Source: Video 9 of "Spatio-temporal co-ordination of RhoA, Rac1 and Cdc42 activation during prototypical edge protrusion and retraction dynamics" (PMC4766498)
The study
The authors seed REF52 rat embryonic fibroblasts on fibronectin in a microfluidic chip, apply timed pulses of PDGF or the Rho kinase inhibitor Y-27632 (which lowers contractility), and use FRET biosensors to follow RhoA, Rac1 and Cdc42 activity together with F-actin.

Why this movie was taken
It is the Rac1 recording for the Y-27632 pulse. One cell in low-serum medium expresses the Rac1-2G biosensor and Lifeact-mCherry, imaged by epifluorescence. Left panel: biosensor emission ratio, reporting Rac1 activity, in colour code (range 1 to 1.29; cold colours presumably low, warm to white high). Right panel: F-actin in inverted contrast, dark meaning more signal. A red bar marks when the drug is present. The protocol is about 30 min before, 30 min with drug and 30 min after washout, with images every 2 min according to the general methods. Any printed clock is hours:minutes. Scale bar 10 µm.

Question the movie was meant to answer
Do Rac1 activity, F-actin and the cell edge change when Rho kinase is inhibited and when the drug is removed, and if so when and where in the cell?

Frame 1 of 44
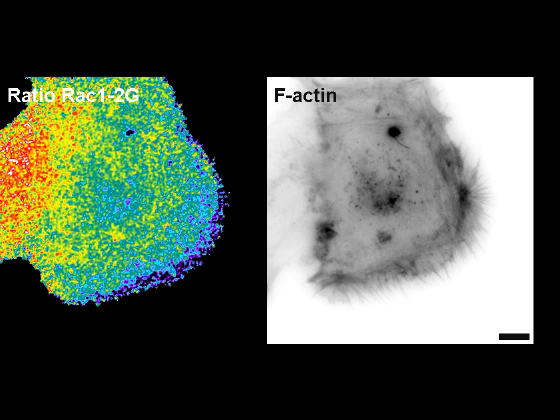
This fibroblast sets its edge by balancing Rac1-driven protrusion against RhoA-driven contraction. Active Rac1 engages the WAVE complex and Arp2/3 to build branched actin that pushes out lamellipodia. RhoA acts through Rho kinase (ROCK) to raise myosin II activity, tensing actin bundles anchored at fibronectin adhesions. Y-27632 blocks ROCK, so the experiment asks whether releasing tension also alters Rac1 and lets the edge advance, and whether washout reverses this.

No drug bar is shown, so the cell is at its low-serum baseline and still contractile. Actin bundles run parallel to its convex free margin, and fine actin spikes project beyond them, fanning out from one dense actin focus. These may be filopodia or retraction fibres left by a withdrawing edge; one frame cannot tell. The margin has no broad, smooth lamellipodium, and the Rac1 ratio is lowest there, which fits an edge with little Rac1-driven protrusion. The ratio rises toward the opposite side, past an abrupt drop in Lifeact signal. That area could be a thin extension of this cell or a weakly labelled neighbour, and dim signal makes its high ratio less certain. Actin puncta cluster centrally, probably on vesicles near the nucleus. Later changes at the free margin will be the clearest test.

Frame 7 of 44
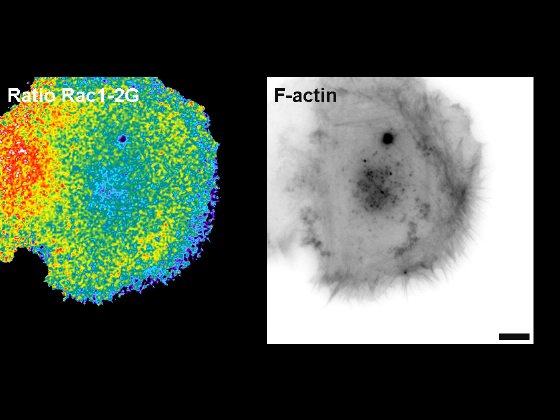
The cell is remodelling its edge before any drug arrives: no bar is shown, so this is baseline behaviour about 12 min in at the stated rate. The dense focus that anchored the fan of spikes loosens gradually, and the margin beside it spreads outward by several micrometres, turning a straight, bundle-lined flank into a convex sheet with small ragged, ribbed protrusions. The actin bundles now lie behind this edge rather than along it. Probably Arp2/3-driven assembly locally outpaced contraction as the focus weakened. Elsewhere along the free margin spikes persist.

Rac1 shows no matching burst: the newly spread region has an intermediate ratio, with lower values only in a narrow rim, and the low band along the lower margin has thinned. Local activation may be modest or missed between images.

Inside, the actin patches by the Lifeact drop break up and new clusters appear behind the lower free margin, possibly ruffles or endomembrane actin. Any drug effect must exceed this spontaneous turnover.

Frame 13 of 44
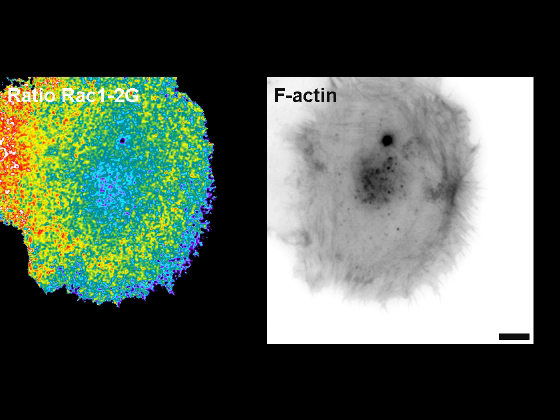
The fibroblast is still in its no-drug baseline, about 24 min in at the stated rate, yet it spreads spontaneously on one flank. Next to the Lifeact drop, the actin-rich cell body advances several micrometres, and the concave notch there fills and then becomes a steep, straighter edge. The actin patches that lined this boundary shift outward and mostly disperse as a smoother sheet takes their place, probably by branched actin assembly. The rim at the notch goes from low to intermediate or high Rac1 ratio, a pattern consistent with Rac1-driven spreading. The highest-ratio zone shrinks outward as the body advances, so it follows the thin, dim region, and part of its height may still be a weak-signal effect.

The perinuclear low-ratio zone has widened by more than half since the last image and has deepened steadily since the start. No drug is present, so this drift belongs to the baseline, through slow redistribution of Rac1 activity, changing cell thickness or sensor bleaching.

The opposite free margin barely moves and keeps its low rim. Its actin focus persists as a star with a new actin patch on its inner side, probably still anchored under tension. Along the lower margin, bundles and long spikes give way to a finer, ragged fringe.

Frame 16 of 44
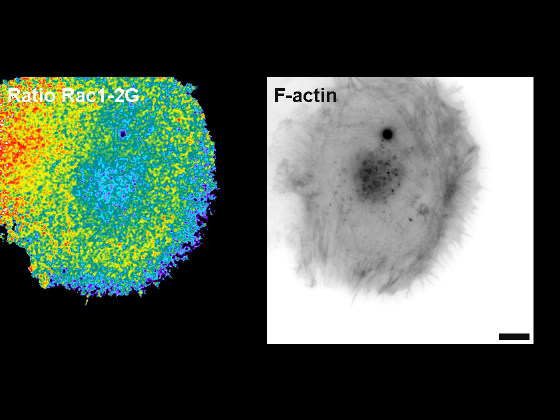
The fibroblast is still contractile and without drug at about 30 min, and its lower margin now retracts. The margin keeps its ragged lobes at first, then pulls in by a few micrometres late in the interval and becomes smoother. One thin process is left reaching to the former edge, most simply a retraction fibre. This suggests that at least some of the marginal spikes are retraction fibres rather than filopodia. The low Rac1 rim becomes more continuous along this edge, consistent with little Rac1-driven protrusion, although thin, dim edges make the ratio less certain.

The actin focus on the free margin now does come apart: its inner patch shrinks to remnants and the star narrows into a spindle. Thick bundles gather along and behind the lower free margin, probably as myosin II tension is redistributed.

On the Lifeact-drop flank, an actin patch pushes farther outward, probably a ruffle. The moderately high Rac1 ratio broadens inward there while its peak softens, so Rac1 polarity persists.

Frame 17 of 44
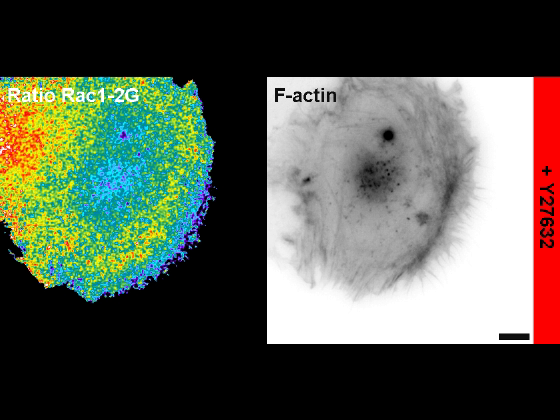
Rho kinase inhibition begins here, as the bar marks Y-27632 arriving at about 32 min at the stated rate, but the free margin does not yet look relaxed. Instead of dissolving, its actin gathers into a narrower, denser arc: the spindle left from the old focus now runs almost continuously into the lower bundles, and spikes stand out beyond a thin fringe. Residual myosin II tension could still be compacting these filaments, because existing myosin phosphorylation must be lost before bundles relax; this may also continue the baseline remodelling.

The Lifeact-drop flank behaves differently. A thin sheet fills much of its notch, advancing several micrometres, with new faint actin patches and an intermediate-to-high Rac1 ratio. The lower tip also edges outward. This could be early release from contraction, but similar spreading occurred without drug.

Rac1 ratio rises modestly in patches behind the lower and upper free margins, while the low rim beside the arc persists. One time point cannot establish a drug response.

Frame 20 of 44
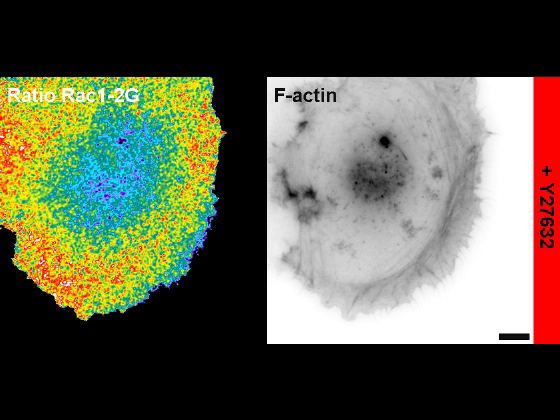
The fibroblast now responds as expected when ROCK is inhibited: over about 6 min it loses tensed actin and spreads along nearly all its visible edge. The dense arc at the free margin first sharpens further, then loosens into separate thin filaments, probably as myosin light chains lose phosphorylation and residual tension runs out. A thin, finely ribbed sheet advances beyond it, burying the bases of the spikes, and the lower tip gains about 6 µm.

Rac1 ratio climbs step by step in a broad peripheral band, strongest at the lower flank and upper free margin, while the perinuclear region stays low or dips. This argues against a uniform shift in the signal. The rise comes first along the free margin: by about 34 min the ratio there already exceeds its baseline range while the arc is still tightening, and the edge advances clearly only from about 36 min. Rac1 activation is therefore unlikely to be only a consequence of spreading or bundle loss, although a one-image lead is short. Loss of ROCK's restraint on Rac1 is a plausible cause; in other cells ROCK phosphorylates the Rac GAP FilGAP, which inactivates Rac (PMC4059726). Beside the old arc, the edge advances despite a persistent low rim, so a low ratio there does not rule out protrusion.

Dense actin patches build on the Lifeact-drop flank, probably ruffles.

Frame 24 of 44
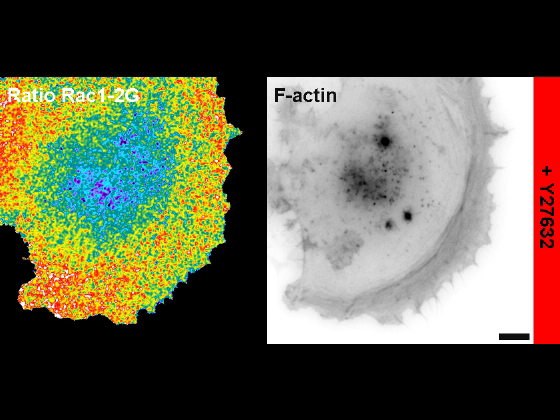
Over the next 8 min with ROCK blocked, the fibroblast exchanges contractile bundles for a spreading actin sheet. The free margin's arc keeps thinning and smoothing into a broad band of fine actin, and the straight bundles near the Lifeact-drop flank fade, as expected when myosin II tension is lost. The edge gains roughly another 3–4 µm along the free margin, becoming scalloped between pointed cusps where spikes persist, probably at lingering adhesions or filopodia.

Rac1 ratio nears a plateau early at the upper margin and lower tip. Beside the old arc it lags: the edge there advances first, and the ratio catches up only late in the interval, when the low rim shrinks to remnants. Protrusion and Rac1 activation are therefore not locked together locally, unless the thin rim simply hid the rise. The perinuclear region stays low, which favours regional Rac1 activation supporting branched actin assembly.

Release is not uniform: the lower tip pushes out a blunt lobe, yet the flank just above it withdraws by several micrometres despite its high ratio, so high Rac1 alone does not ensure advance. The dense flank patches disperse, while other patches appear farther inward, possibly dorsal ruffles.

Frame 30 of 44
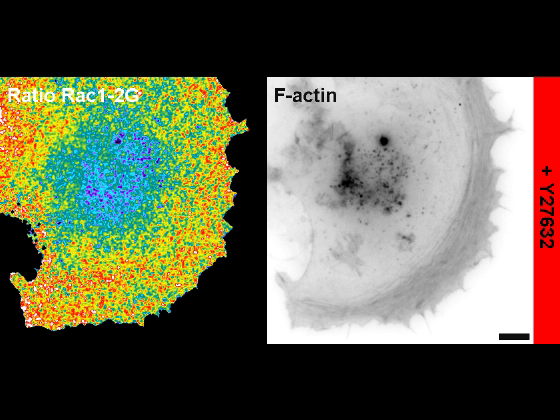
Under continued ROCK inhibition, now about 26 min, the fibroblast slows its spreading and approaches a new shape rather than advancing everywhere. The free margin gains only about another 2 µm in 12 min, although the lower tip still creeps out by about 4 µm. The cell edge bows in between triangular cusps, probably because adhesions hold the spike bases, and the actin behind it is a wider, paler band of fine filaments. The low Rac1 rim there is nearly gone.

The notch above the lower tip keeps withdrawing into a smooth concave arc, leaving a pointed horn, so retraction can proceed with ROCK blocked. Membrane tension with lost adhesion, or myosin driven by other kinases, could explain it. Rac1 ratio softens late near the lower tip while it is still edging up beside the old arc, so the response is not ending everywhere at once. The low perinuclear zone extends toward the notch.

One dense actin cluster swells, then breaks up within a few minutes, with no clear Rac1 peak. Another travels roughly 10 µm inward from the Lifeact-drop flank to the perinuclear region, which strengthens the dorsal ruffle idea. A small patch of raised Rac1 ratio accompanies this one for two images, as a Rac1-driven ruffle would show.

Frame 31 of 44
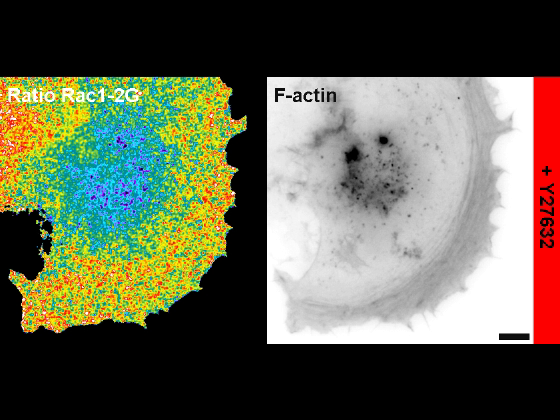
With ROCK still blocked, about 28 min into the pulse, the fibroblast's outer edge has nearly settled, but its interior actin and the notch are still changing. Over these 2 min the free margin and its pale actin band barely move, so spreading there has probably reached a balance between assembly, adhesion and membrane tension.

The notch keeps eating inward, mainly along its upper side, by roughly 3–6 µm, its fastest step so far; the horn below narrows while its tip stays put, probably pinned by an adhesion. The low perinuclear zone now borders this edge, so the notch is cutting into cytoplasm of intermediate to low Rac1 ratio rather than high. Its rim is ragged and patchy, and some gaps there may be thin cytoplasm too dim for the ratio.

The elongated perinuclear actin patch condenses into a compact knot near its outer end, while diffuse flank patches become a sharper ridge, consistent with dorsal ruffles folding up. The ridge lies close to a sharpened boundary between high and low Rac1 ratio, but the knot itself has no clear Rac1 peak. Lower peripheral Rac1 ratio remains elevated, with fewer peak values near the tip.

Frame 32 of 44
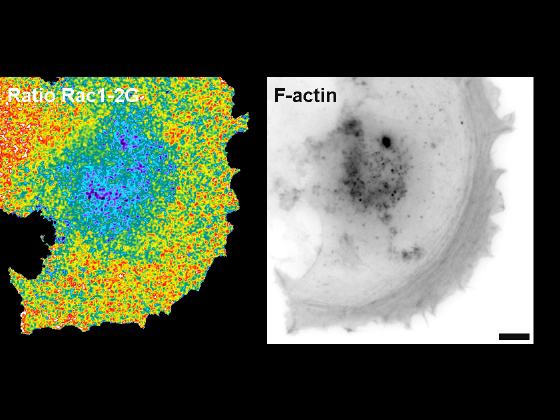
Y-27632 washout begins here, since the drug bar has gone at about 62 min at the stated rate, but the fibroblast still has its relaxed, spread shape. The free margin keeps its wide band of fine actin and scalloped cusps, with no new dense arc and no general pull-back; one small lobe between cusps even fills out slightly. The notch still recedes a little and is now the largest it has been. This persistence is expected if the drug must first clear and ROCK must then rephosphorylate myosin light chains before bundles tighten, so this frame serves as the starting point for recovery.

Actin inside the cell keeps turning over at about its recent pace while the edge stands still. The perinuclear knot and flank ridge break up within one interval into a diffuse, granular patch, and a fresh cluster appears nearby, as transient dorsal ruffles would. Similar turnover occurred before and during the drug, so it need not reflect washout.

Peripheral Rac1 ratio stays elevated, and the perinuclear minimum deepens slightly toward the notch. The ratio rises a little in the dim flank region, where weak signal limits confidence.

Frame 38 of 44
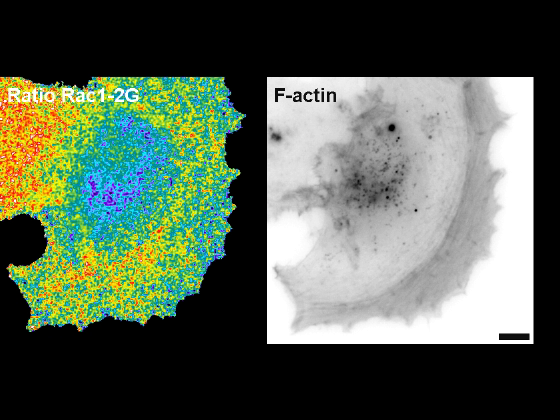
With Y-27632 gone for about 12 min, the fibroblast begins to reverse its Rac1 response before it rebuilds contractile bundles. Peripheral Rac1 ratio holds for the first few minutes, then falls stepwise along the free margin and lower periphery. A patchy low rim returns at the lower free margin, while an intermediate-to-high band persists behind it. The delay fits drug clearance followed by recovery of ROCK's restraint on Rac1, but the late softening seen under drug means some decline may have started earlier.

The edge pulls in only slightly: fine spikes diminish, cusps are joined by smoother concave arcs and the lower tip withdraws about 2 µm. Returning tension between adhesions is a plausible cause, yet the actin band stays broad, with fine parallel filaments and no dense arc.

The notch instead rounds and refills by about 3 µm, while actin strands extend along its upper side, so recovery is not uniform retraction. Inner actin clusters disperse. The dim flank keeps its high ratio.

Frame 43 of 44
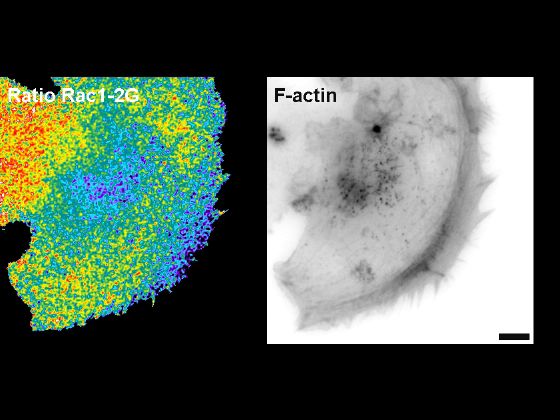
By about 22 min after washout, the fibroblast has regained a contractile-looking lower free margin, reversing much of its response to ROCK inhibition. Low Rac1 ratio first expands from a patchy rim into a continuous band along the lower free margin, mostly in the first half of the interval. The broad actin band then narrows and darkens into a tight arc, with a new dense focus in the last few minutes. This order suggests that Rac1 falls before bundles fully reassemble, probably as recovering ROCK activity restrains Rac1 and re-phosphorylates myosin light chains. However, a short bundle at the upper margin forms earlier, so the two overlap.

The edge withdraws roughly 5–7 µm along the lower free margin but only about 3–4 µm above it, erasing most scallops and leaving fine spikes, most simply retraction fibres. The withdrawal is greatest on the side where the arc tightens most, as expected if it pulls the edge in. The lowest ratios overlie this thinning fringe, where weak signal could exaggerate the drop.

Recovery remains regional: the lower tip barely moves, the notch shrinks by nearly half and the dim flank keeps its high ratio. A transient actin ridge beside the bright inner punctum resembles earlier dorsal ruffles.

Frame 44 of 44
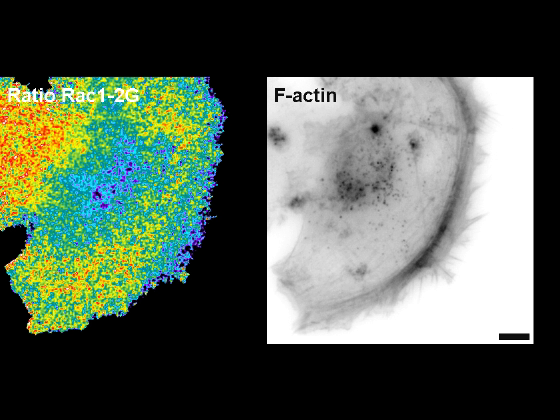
The fibroblast ends the movie, about 24 min after washout, still rebuilding contraction at its free margin. Over this interval the focus in the actin arc lengthens into a dense, continuous bundle, and the edge outside it pulls in by about 2–4 µm, except at one stranded lobe. Fans of fine spikes and that lobe remain, most simply retraction fibres and a patch still held by adhesion. Recovering ROCK and myosin II tension is the likely cause.

Rac1 does not fall further. The low band narrows to a thin rim as the fringe withdraws, which supports the earlier caution that dim, thin cytoplasm contributed to it, while the ratio rises slightly behind the free margin and a little in the interior. One interval cannot show whether that rise will last.

Actin clusters inside the cell still condense and disperse, mostly without matching Rac1 peaks. Overall, ROCK inhibition was followed by higher peripheral Rac1, loss of bundles and spreading; washout largely reversed these at the free margin. The notch opened under drug and has closed back to about its pre-drug size, so it too reversed. The lower tip stays extended with its Rac1 only partly down, and the dim flank hardly responded at any stage. One cell cannot establish cause.

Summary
A fibroblast edge balances Rac1-driven branched actin assembly against ROCK–myosin II tension. Before drug (0–30 min at the stated rate), this cell remodelled its edge spontaneously, but its free margin kept actin bundles, spikes and a low Rac1 rim. Its perinuclear Rac1 ratio drifted down over the same period.

Y-27632 arrived at about 32 min. By 34 min peripheral Rac1 ratio exceeded its baseline range while actin was still gathering into a denser arc. From 36–38 min the arc loosened and a thin ribbed sheet advanced along the free margin. By 46 min fine actin formed a broad band behind a scalloped edge. Spreading then slowed, probably as assembly, adhesion and membrane tension came into balance, while a notch opened above the lower tip.

After washout at about 62 min, the relaxed shape persisted for several minutes. Peripheral Rac1 ratio began to fall at about 68 min and was clearly lower by 74 min. By 84–86 min the actin had condensed into a tight arc, the free margin had pulled in and the notch had closed to its pre-drug size, probably through recovered myosin tension. The lower tip stayed extended.

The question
The movie answers this partly. Rac1, F-actin and the edge all changed after ROCK inhibition, in that order at the free margin and within about 6 min (frames 17–20), and mainly at the free margin and lower periphery (frame 24). The perinuclear region stayed low, so this was not a uniform signal shift. After washout the response held at first (frame 32), Rac1 then declined (frame 38), and the actin arc and withdrawal followed (frames 43–44). Reversal was regional: the free margin and notch largely recovered, the lower tip did so only partly, and the dim flank hardly changed at any stage. Near the lower tip, Rac1 had already eased before washout. Causality remains unproven because this is one cell, its baseline was restless, and low signal at thin edges can create false ratio gradients (PMC8418531).

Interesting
First, Rac1 ratio rose about 2 min before the free margin advanced, and fell before the main arc re-formed. ROCK may restrain Rac1 directly, as through the Rac GAP FilGAP in other cells (PMC4059726), rather than only through tension. Confidence is moderate to low: the first lead is one image and one short bundle formed before the main arc. In the companion RhoA recording of another cell, the ratio instead dropped at drug onset and then climbed above its pre-drug level at the periphery, so the drug does not simply switch RhoA off. Test: faster imaging of Rac1 with a myosin phosphorylation or traction readout, and washout with Rac1 held active.

Second, the notch opened under drug and closed after washout. It began beside high Rac1 ratio, but its fastest withdrawal cut into cytoplasm of intermediate to low ratio. A companion F-actin recording also shows a concave edge forming under drug and filling after it. Membrane tension, adhesion loss or ROCK-independent myosin activity could drive the opening. The movement is clear, the mechanism a guess. Test: image paxillin, and add blebbistatin or an MLCK inhibitor.

Third, the perinuclear Rac1 minimum deepened mostly before the drug arrived; under drug the low zone mainly widened, and it stayed wide until the last image. The deepening is therefore not a drug response, and cell thickness, endomembrane biosensor or bleaching could contribute to both. Confidence that the drug widened it is low. Test: a non-binding biosensor control, confocal ratio imaging and repeat cells without drug.

